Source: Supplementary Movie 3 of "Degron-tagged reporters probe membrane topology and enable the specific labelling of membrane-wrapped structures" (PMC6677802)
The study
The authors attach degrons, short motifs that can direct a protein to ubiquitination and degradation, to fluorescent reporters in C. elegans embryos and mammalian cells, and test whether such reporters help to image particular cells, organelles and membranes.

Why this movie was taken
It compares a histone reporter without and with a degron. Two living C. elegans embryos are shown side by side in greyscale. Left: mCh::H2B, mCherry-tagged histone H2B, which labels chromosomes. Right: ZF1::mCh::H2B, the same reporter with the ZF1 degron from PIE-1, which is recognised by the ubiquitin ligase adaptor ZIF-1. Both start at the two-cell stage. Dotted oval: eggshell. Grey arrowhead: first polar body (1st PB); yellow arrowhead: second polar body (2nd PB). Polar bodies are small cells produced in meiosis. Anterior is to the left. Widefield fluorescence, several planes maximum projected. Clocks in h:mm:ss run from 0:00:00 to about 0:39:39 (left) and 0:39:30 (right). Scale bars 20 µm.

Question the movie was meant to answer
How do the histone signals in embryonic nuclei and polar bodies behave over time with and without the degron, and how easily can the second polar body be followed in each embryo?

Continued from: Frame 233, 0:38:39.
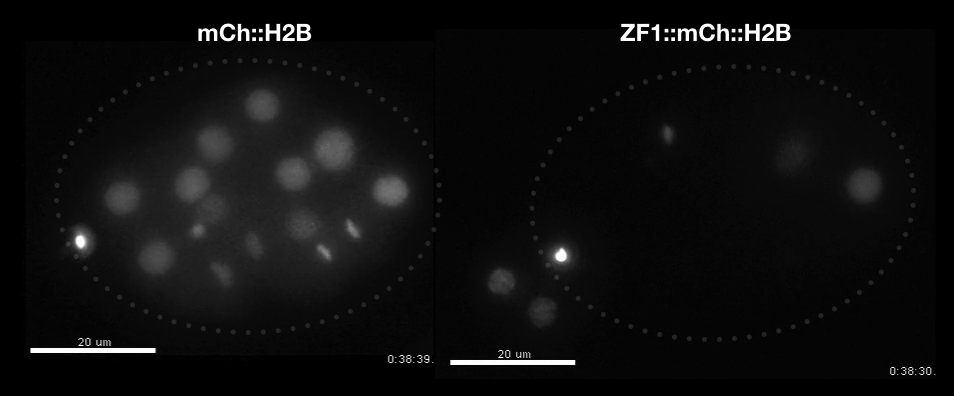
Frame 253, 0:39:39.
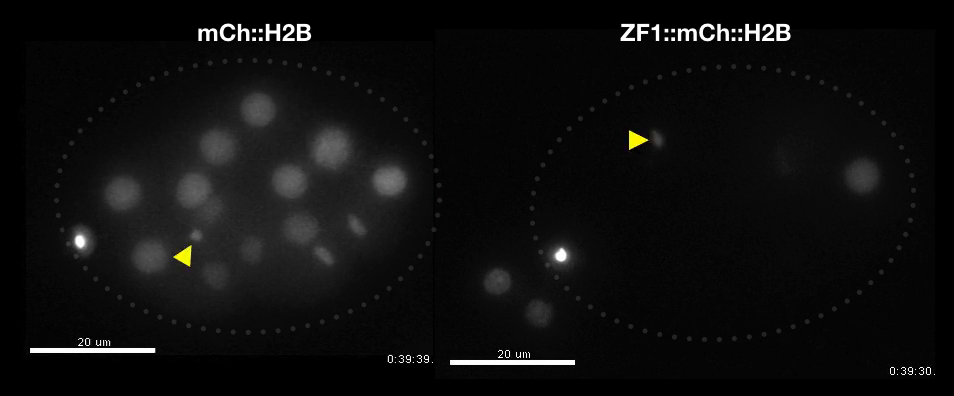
The control's E cell is finishing division just behind MS. Its sister chromatin sets move from about 6 to 7 µm apart, then thicken and dim, while MS's daughters round up into pale nuclei at nearly constant separation. Both changes fit telophase decondensation.

With ZF1, C's faint nucleus collapses within a minute to a barely visible narrow band. It has probably entered mitosis, releasing unbound histone as its envelope breaks down, although further degradation or a focus change could contribute. The control's C stays large and broadly labelled. P3 remains distinct with ZF1, so reporter protection still follows the germline.

The second polar body with ZF1 shifts about 2 µm anteriorly, mainly in the first half-minute, and is still the sole clear spot nearby. The control's barely moves and is about as bright as the AB-lineage nuclei around it. Its arrowhead points more toward one of those nuclei, but the compact spot is the better candidate by size and tracking. Clearing somatic histone thus exposes the polar body without needing to brighten it.

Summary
Both embryos begin with maternally supplied tagged histone in AB and P1. AB enters mitosis first and separates its chromosomes by 1:39. P1 follows by about 3:30, giving four cells by 7:00. In the control, every lineage keeps its label, and re-formed nuclei swell and brighten, probably by importing histone. Divisions continue in sequence: ABa and ABp around 15:00, EMS by 18:00, P2 by 22:39, the AB granddaughters around 31:00, then MS and E, reaching fourteen chromatin sets by 38:39.

With ZF1, somatic nuclei lose label in order: AB's daughters from about 7:00, MS and E by 24:19, then C by about 29:19. P3 remains distinct to the end. This fits ZIF-1 acting in somatic cells and sparing the germline, as known from other work, though ZIF-1 is not imaged. The visible divisions, including faint MS and E anaphases, continue on a broadly similar schedule despite clearance. Polar bodies keep their label, probably because membranes separate their histone from the embryo's degradation machinery. The second moves inward around 11:00 with ZF1 and 15:00 in the control, probably engulfed, and its condensed chromatin becomes even by about 23:30 and 21:20 respectively.

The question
The movie answers clearly for these two embryos. Without the degron, embryonic nuclei stay labelled and multiply, and the second polar body becomes easy to confuse with mitotic chromatin (16:59, 29:19) and is no brighter than several nearby nuclei at 39:39. With ZF1, somatic nuclei fade (6:59 onward), while P3 and both polar bodies persist, leaving the second polar body the only clear spot in the anterior interior from 16:59 to 39:30. It dims too, so the gain is contrast, not brightness. With one embryo per condition and no ZIF-1 loss here, the movie cannot establish reproducibility or prove the mechanism. A companion movie of the same study supports it: a ZF1-tagged lamin also fades first in AB's daughters, but not after zif-1 RNAi.

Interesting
AB's daughters lose ZF1-tagged histone well before EMS's lineage, although all are somatic. PIE-1::GFP likewise falls in ABa and ABp but holds steady in EMS during the four-cell stage [PMC6288838], so ZIF-1 may become active earlier in AB. A smaller starting supply is less likely, since ABa and ABp are not dimmer than EMS in the control. I am confident of the order, not the cause. Following ZIF-1 protein in each cell would help.

MS and E still show faint streaks that split around 36:30 and 37:30 with ZF1, so they are almost certainly chromosomes. Chromatin-bound histone may resist degradation, or mitotic compaction may simply reveal a small remnant. Photoconverting old histone and following its loss would separate slow turnover from new synthesis.

The second polar body's condensed chromatin turns into an even spot in both embryos and stays so. In other work this marks breakdown of the corpse's own membrane inside the phagolysosome, about 10 minutes after engulfment [PMC11581207]. If so, ZF1-tagged histone survives that breakdown because the phagolysosome membrane still separates it from the cytosol. I am fairly confident of the change and moderately so of the cause; co-imaging a membrane marker would test it.

